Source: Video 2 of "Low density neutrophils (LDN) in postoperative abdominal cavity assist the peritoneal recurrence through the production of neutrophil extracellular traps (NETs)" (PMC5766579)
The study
The authors collect low density neutrophils from abdominal washings of patients after gastric cancer surgery. These cells can release neutrophil extracellular traps (NETs), web-like extracellular DNA. The authors test how human gastric cancer cell lines behave with and without these neutrophils and NETs.

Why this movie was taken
It belongs to the time-lapse set following tumour cells in culture (DMEM with 10% serum) after a short adhesion assay, or in comparison cultures. The file has no descriptive caption. The line is probably MKN45 or OCUM-1; which one, and whether neutrophils or NETs are present, is not stated. The sparse field suggests tumour cells alone, but this is unsure. Single greyscale panel that looks like phase contrast; no fluorescent marker is visible in the supplied frames, so NETs are not labelled here. The printed clock runs from 00h00min to 23h30min over 236 frames, about 6 min apart. No scale bar is visible.

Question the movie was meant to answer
What happens to the cells over about a day in culture, in number, shape, position and survival?

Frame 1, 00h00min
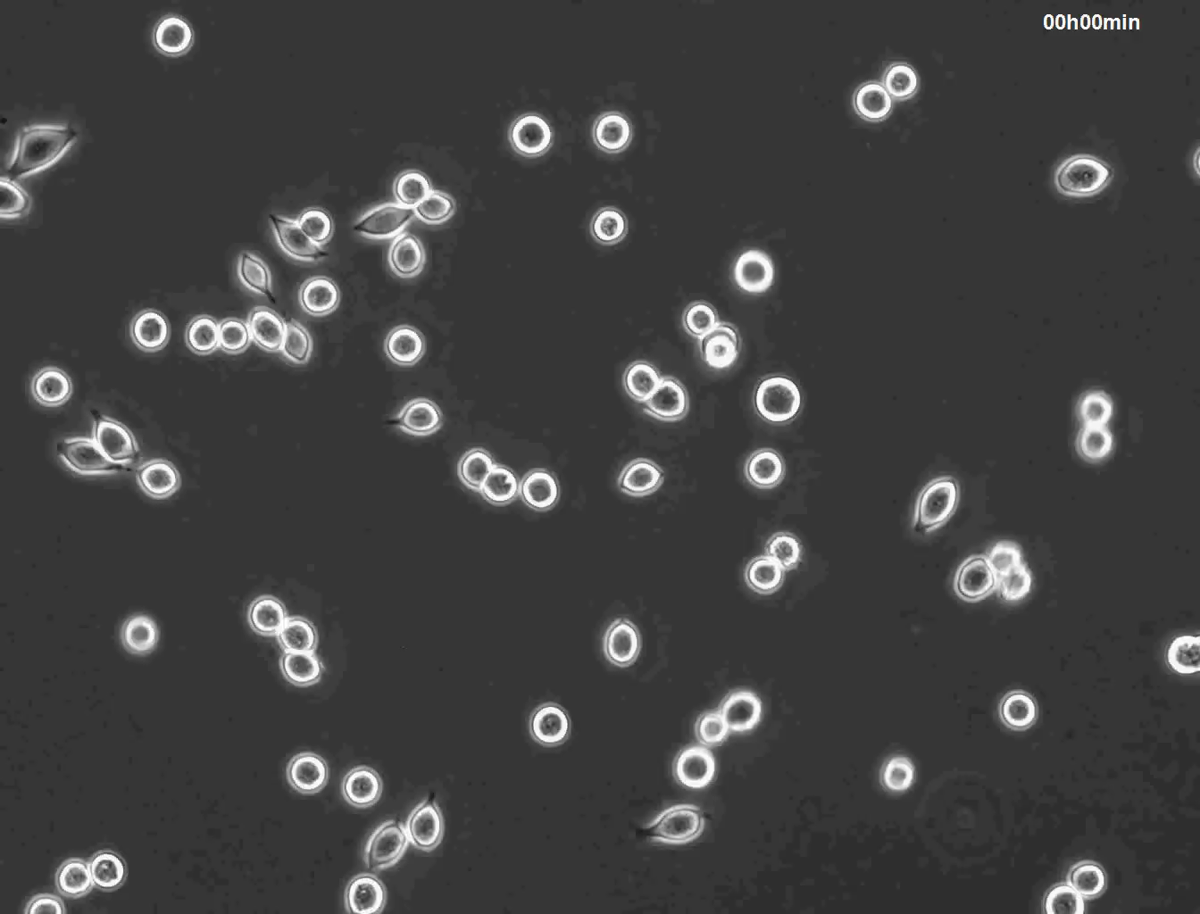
These are human gastric cancer cells, probably MKN45 or OCUM-1, caught soon after settling onto the culture surface. In adherent tumour cells generally, integrins grip matrix and serum proteins on the substrate, actin pushes the edge outward, and the cell flattens; a spread cell can then crawl, and it rounds up again to divide. Serum supplies adhesion proteins and growth factors, so the next day tests whether these cells spread, migrate, multiply or die. The wider study asks whether neutrophils and their NETs alter that behaviour.

Attachment is at an early, uneven stage. Most of the roughly 70 cells are still spheres whose bright phase halos show that they are tall and barely spread, while a minority have become spindles or teardrops with thin dark tips, showing that they have gripped the surface and begun to polarise. Many sit in pairs or short chains; these could be clumps carried over from suspension or recent daughters, and one frame cannot separate them. A few cells have ragged, knobbly outlines, possibly blebbing from stress or early death. I see no distinct population of small, neutrophil-like cells, which fits tumour cells alone, but unlabelled NETs could escape phase contrast.

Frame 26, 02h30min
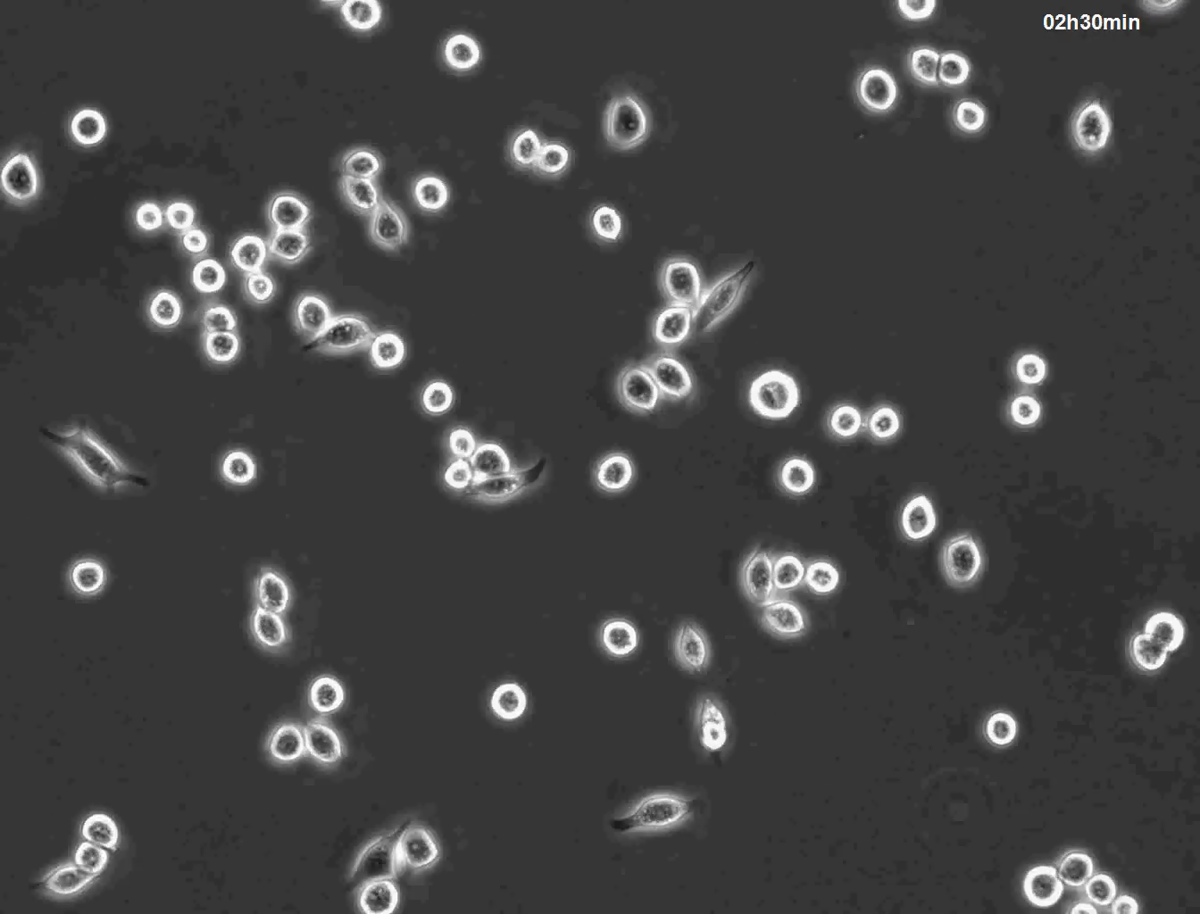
The tumour cells are dividing while they attach and spread reversibly. The field rises from about 70 to about 84 cells; some may have entered from outside, but at least four divisions contribute. A tall bright sphere near the centre cleaves at 00h30 and a large round cell in the upper field by 01h42. The lone round cell at the upper left divides by 01h54, and one leaning on a spread cell left of centre by 02h06. The large sphere left in the centre stays round, but by 02h30 a bar crosses it, probably a metaphase plate, so it is likely in mitosis rather than resting.

Spreading fluctuates. A sphere near the first dividing upper cell flattened by 00h48 and remains spread, and one left-hand spindle keeps its long tails, but nearby cells appear to stretch out and round up again within half an hour, suggesting that young adhesions form and release repeatedly. Contacts in the clusters are equally temporary. Round cells also shift by several diameters, perhaps partly passive drift of weakly held cells.

I see no clear death. The ragged pair I flagged as possible dying cells seems to have become smooth and intact, so its blebbing was more likely late division.

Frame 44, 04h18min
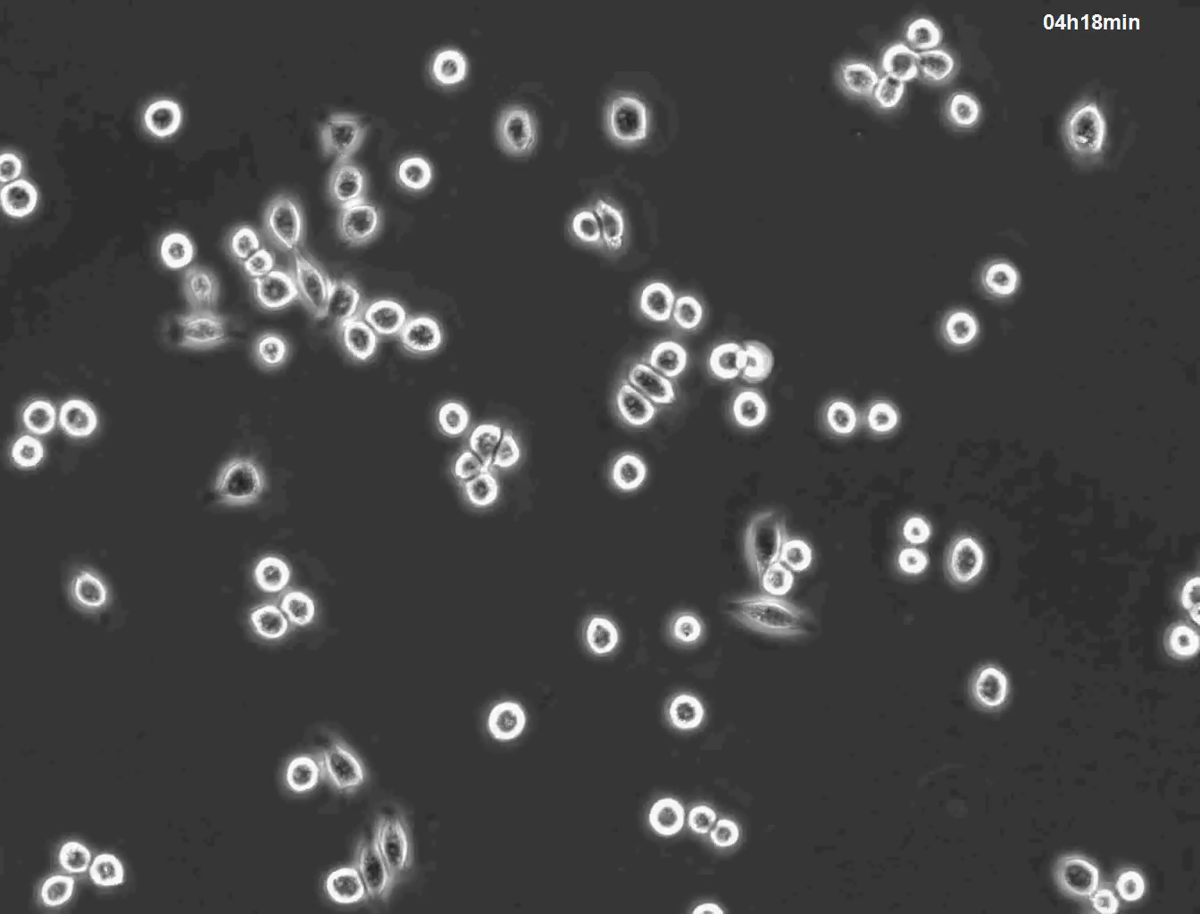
The tumour cells are still cycling while their attachment keeps turning over. The large central sphere shows a bar-like plate edge-on at 02h42, 02h54 and 03h30, then splits at about 03h42, so its rounding was mitotic, with the plate probably standing for an hour before anaphase. A second cell, in the right half of the field, shows the sequence more fully: it changes from an oval to a bright sphere by about 03h42, cleaves at 04h06 and is two small daughters by 04h18. A large cell in the lower-right corner turns lumpy and divides between 02h48 and 03h00. In other cells, mitotic integrins fail to strengthen matrix adhesion (PMC10104879), which probably helps this rounding.

Rounding is not always mitotic. The lower spindle withdraws its tips by 02h48 and is still undivided at 04h18. The long-tailed left-hand spindle retracts within six minutes after 04h00, and it is too soon to say whether it is entering mitosis; actomyosin remodelling drives both kinds of rounding (PMC10165398), so shape alone does not separate them. Round cells also gather beside it, so clusters form by encounter as well as division. Other cells stay spread, notably two near the centre-right cluster.

The count edges up to about 88, though edge traffic contributes, and I see no clear death.

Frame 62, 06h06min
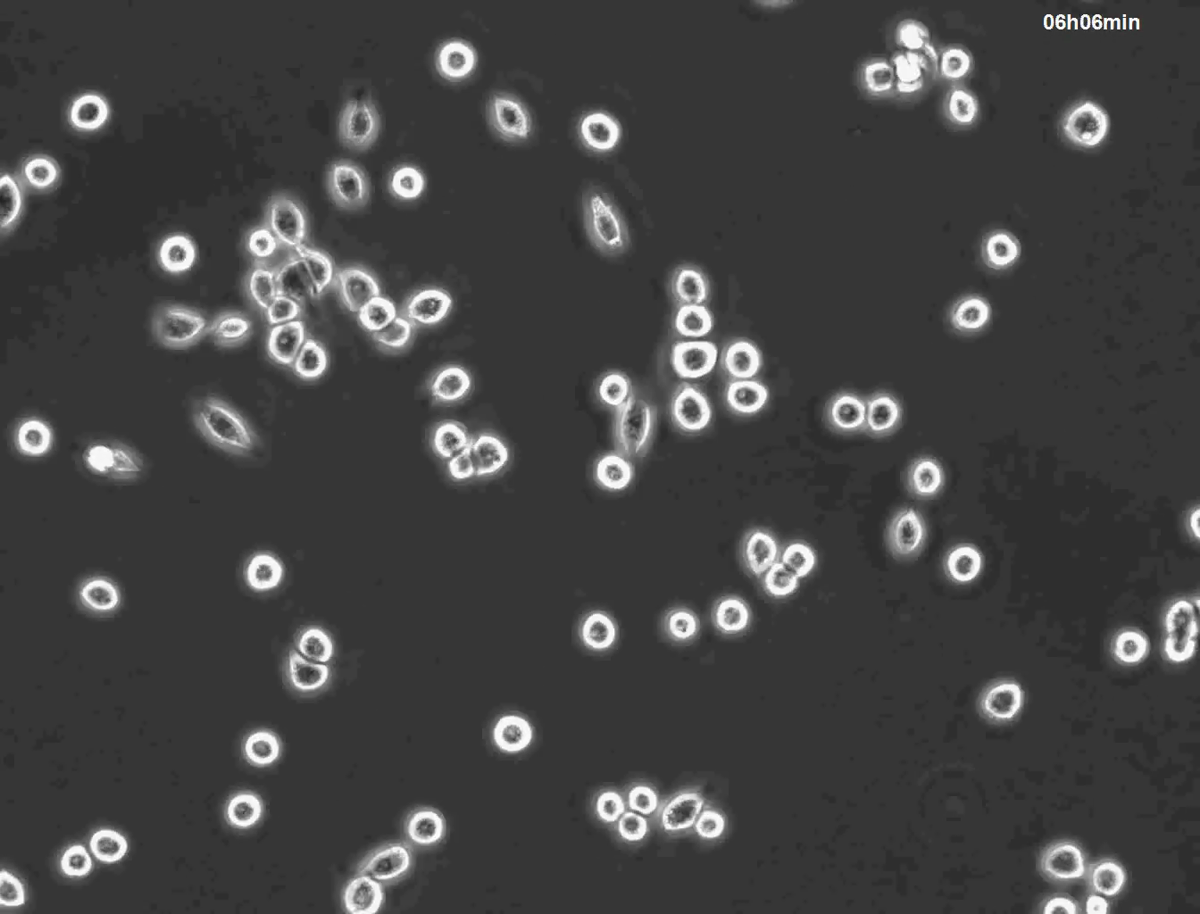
The tumour cells keep dividing, but one division appears to reverse. The two daughters of the large central sphere, born at 03h42, overlap from 04h18 and lie one within the other's outline at 05h06. By 05h54 a single smooth cell remains, larger than its neighbours, and no second cell is seen to leave. Cytokinesis probably failed and the daughters rejoined as one cell, which would have two nuclei; one daughter engulfing the other could look similar.

Other divisions succeed. The left-hand spindle that rounded just after 04h00 is waisted at 04h36 and two small daughters by 04h42, so its rounding was mitotic. By 05h12 these overlap, and at 06h06 an intensely bright body still sits on a flattened cell. That brightness could suggest death, but stacking is likelier: the daughters born at 04h18 overlapped too, then separated intact. In the bottom-centre group the large cell divides by about 05h30, after another round cell joined it.

Adhesion to the substrate still competes with rounding and contact with neighbours, probably because both kinds of attachment are weak. The two spread cells near the centre-right cluster have contracted, whereas a left-hand spindle and one in the upper centre stay elongated. One cell flattens beneath its neighbours in the upper-left cluster.

About 90 cells are now present, so net growth is slight. I see no clear death.

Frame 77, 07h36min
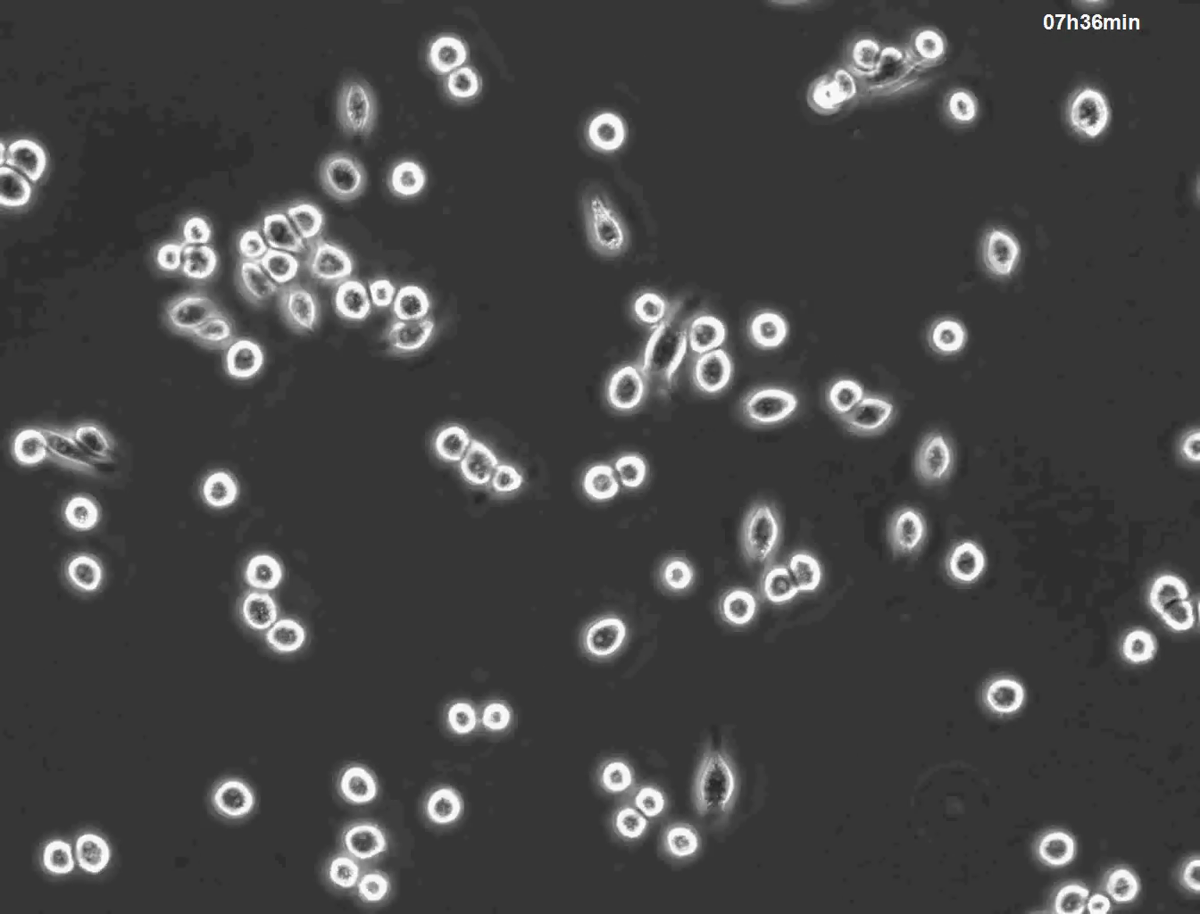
The tumour cells continue to divide, while much of their spreading remains a brief probing of the surface. The large sphere in the lower centre, still whole at 06h24, is two touching daughters by 06h36, and a round cell beside the upper-left cluster splits by 06h48. Both pairs stay rounded afterwards, the second joined by a neighbour. The pair at the upper left forms differently: a spindle rounds up, shifts and meets an existing sphere.

Spreading takes tens of minutes and often reverses. One of the lower-left pair stretches into a spindle by 06h36 and is round again by 07h24; a small cell in the central trio does the same faster. Early adhesions probably fail under actomyosin tension before maturing. The bottom-centre spindle holds on, and the large central cell formed when two daughters apparently rejoined stretches into a spindle from about 07h18, so it remains able to attach and polarise.

The very bright left-hand body settles beside its partner, supporting stacking rather than death. A similar body persists in the upper-right cluster, its fate unclear. Roughly 94 cells are visible.

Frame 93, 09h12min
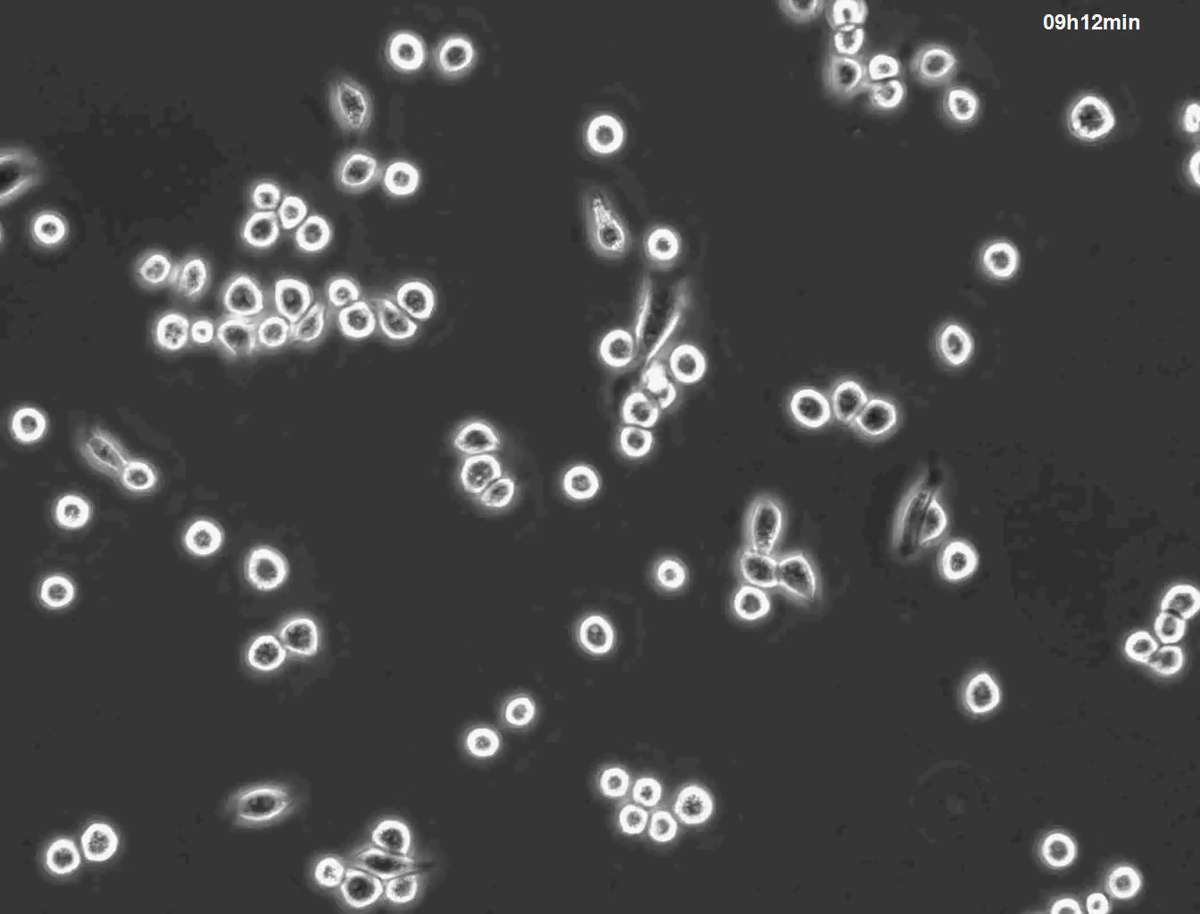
The tumour cells now gain more from moving and regrouping than from multiplying: about 96 are visible against roughly 94 before. In the central group, a round cell probably divides between 08h24 and 08h42, giving two small bodies. The bright, lumpy structure there at 09h12 is most likely those daughters overlapping, though blebbing is possible.

Clusters exchange members. One cell of the pair below this group stretches, leaves its partner and joins the central chain by 09h12, while the upper-left cluster separates into a compact foursome and a lower row. A single cell also joins the bottom-left group, so encounter alone enlarges it. The stretching suggests active crawling in some cells; passive drift may move the rounder ones.

Adhesion stays reversible. The bottom-centre spindle rounds up by 08h24 and has not divided, so retraction or early mitosis both fit. Conversely, a right-hand cell lengthens against its neighbour, and a round lower-left cell becomes a spindle. The upper-right bright body resolves into apparently intact stacked cells, weakening the case for death.

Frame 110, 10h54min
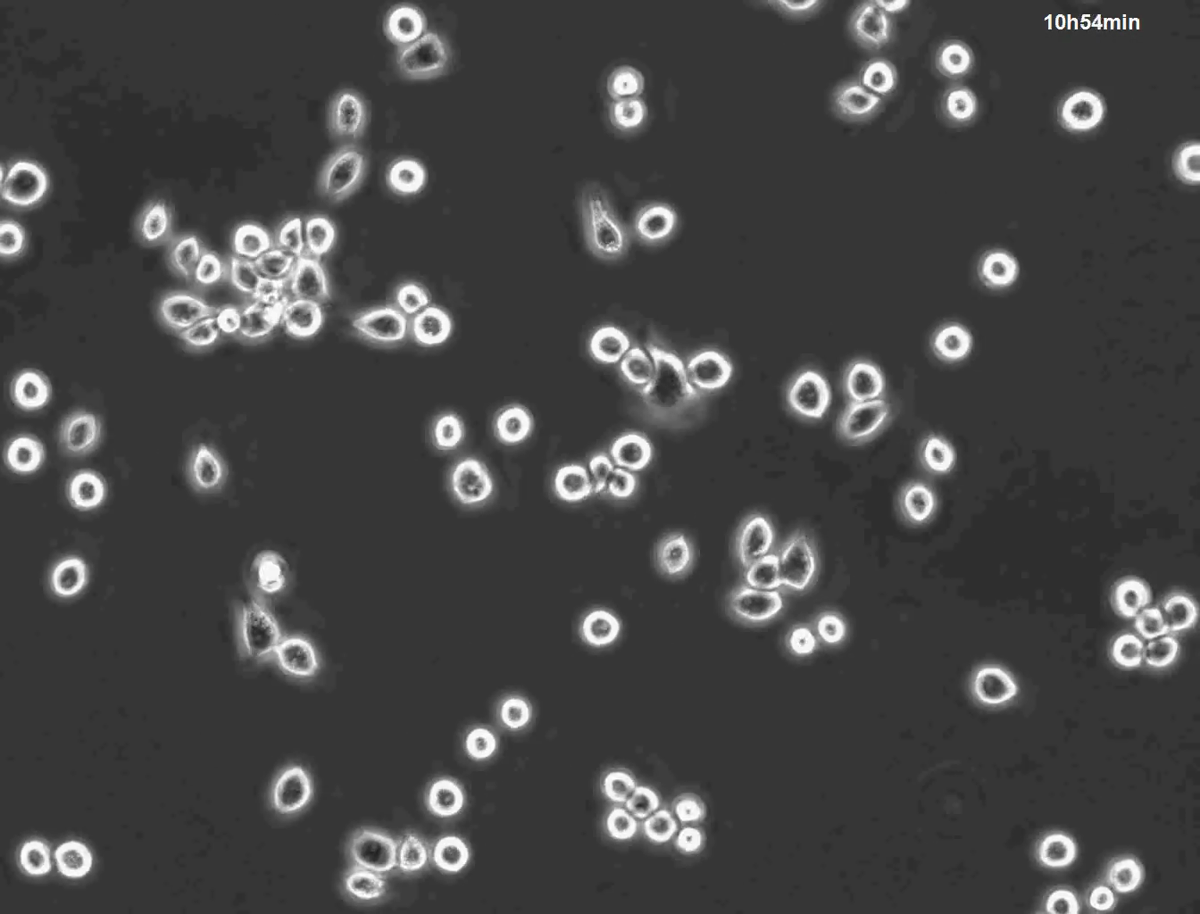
The tumour cells are multiplying faster again: at least five cells divide, raising the visible count from about 96 to about 102. Two round cells, one lower left and one on the right beside a spindle, are cleaving by 09h30, and one in the upper centre is two by 09h48. One in the upper-left cluster splits at about 10h00. The bottom-centre cell that rounded from a spindle at 08h24 cleaves at 10h42; more than two hours as a sphere is long for mitosis alone, so it probably let go of the surface before mitosis began. The right-hand cell is lumpy as it divides, yet its daughters are smooth by 09h48, consistent with normal cortical blebbing around cytokinesis. The central lumpy body likewise becomes intact cells, supporting division.

Contacts alternately tighten and break. The upper-left foursome and lower row merge into one aggregate, whereas a left-hand pair stretches into aligned spindles by 10h00, then separates and shortens, probably as adhesions release under tension. The right-hand spindles also contract. The large, apparently rejoined central cell, a long spindle until about 09h36, draws in its ends and then spreads broadly on one side, probably by extending a lamella. The new bright body in the aggregate could be dividing or blebbing; I see no clear death.

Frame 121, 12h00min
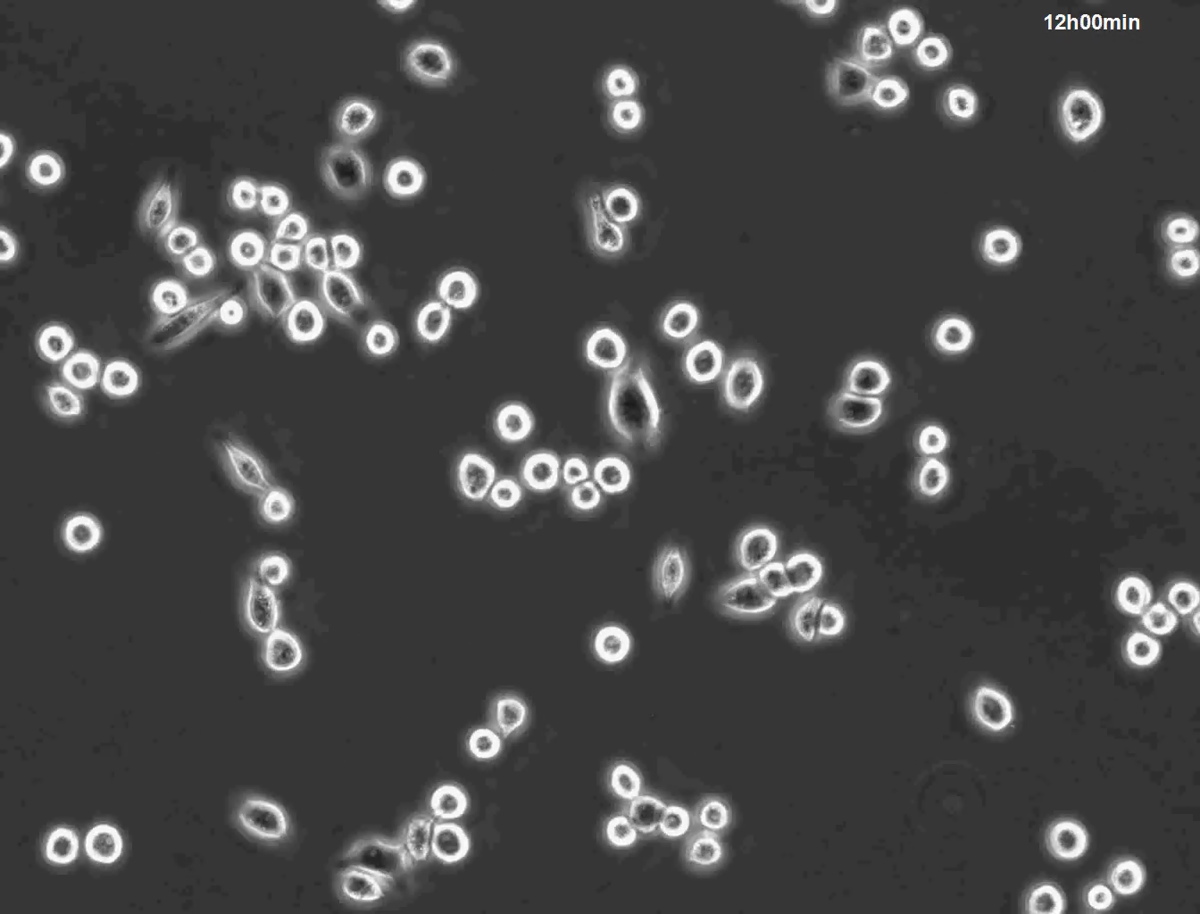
The tumour cells spend this hour mainly rearranging rather than multiplying. The count stays near 103, against about 102, and I cannot confirm a new division. The upper-left aggregate opens out: overlapping bright bodies shift through it until 11h36, then resolve by 11h48 into smooth, separate cells. This favours stacking over death for the bright body I left open, though a concealed division remains possible. At its margin, several cells flatten, one into a long spindle by 11h18 that still holds at 12h00, probably because freed cells gain access to the substrate.

The bright left-hand body also resolves into two intact cells by 11h24; one reaches a nearby spindle by 11h36. A round cell covering about two diameters in 12 minutes suggests weak attachment and some passive movement. Four separate left-hand cells likewise gather by 11h18, then loosen.

Spreading remains reversible: two lower-left cells stretch end to end and shorten by 11h48, and the broad central cell narrows into a teardrop by 12h00, probably by retracting its lamella. I see no clear death.

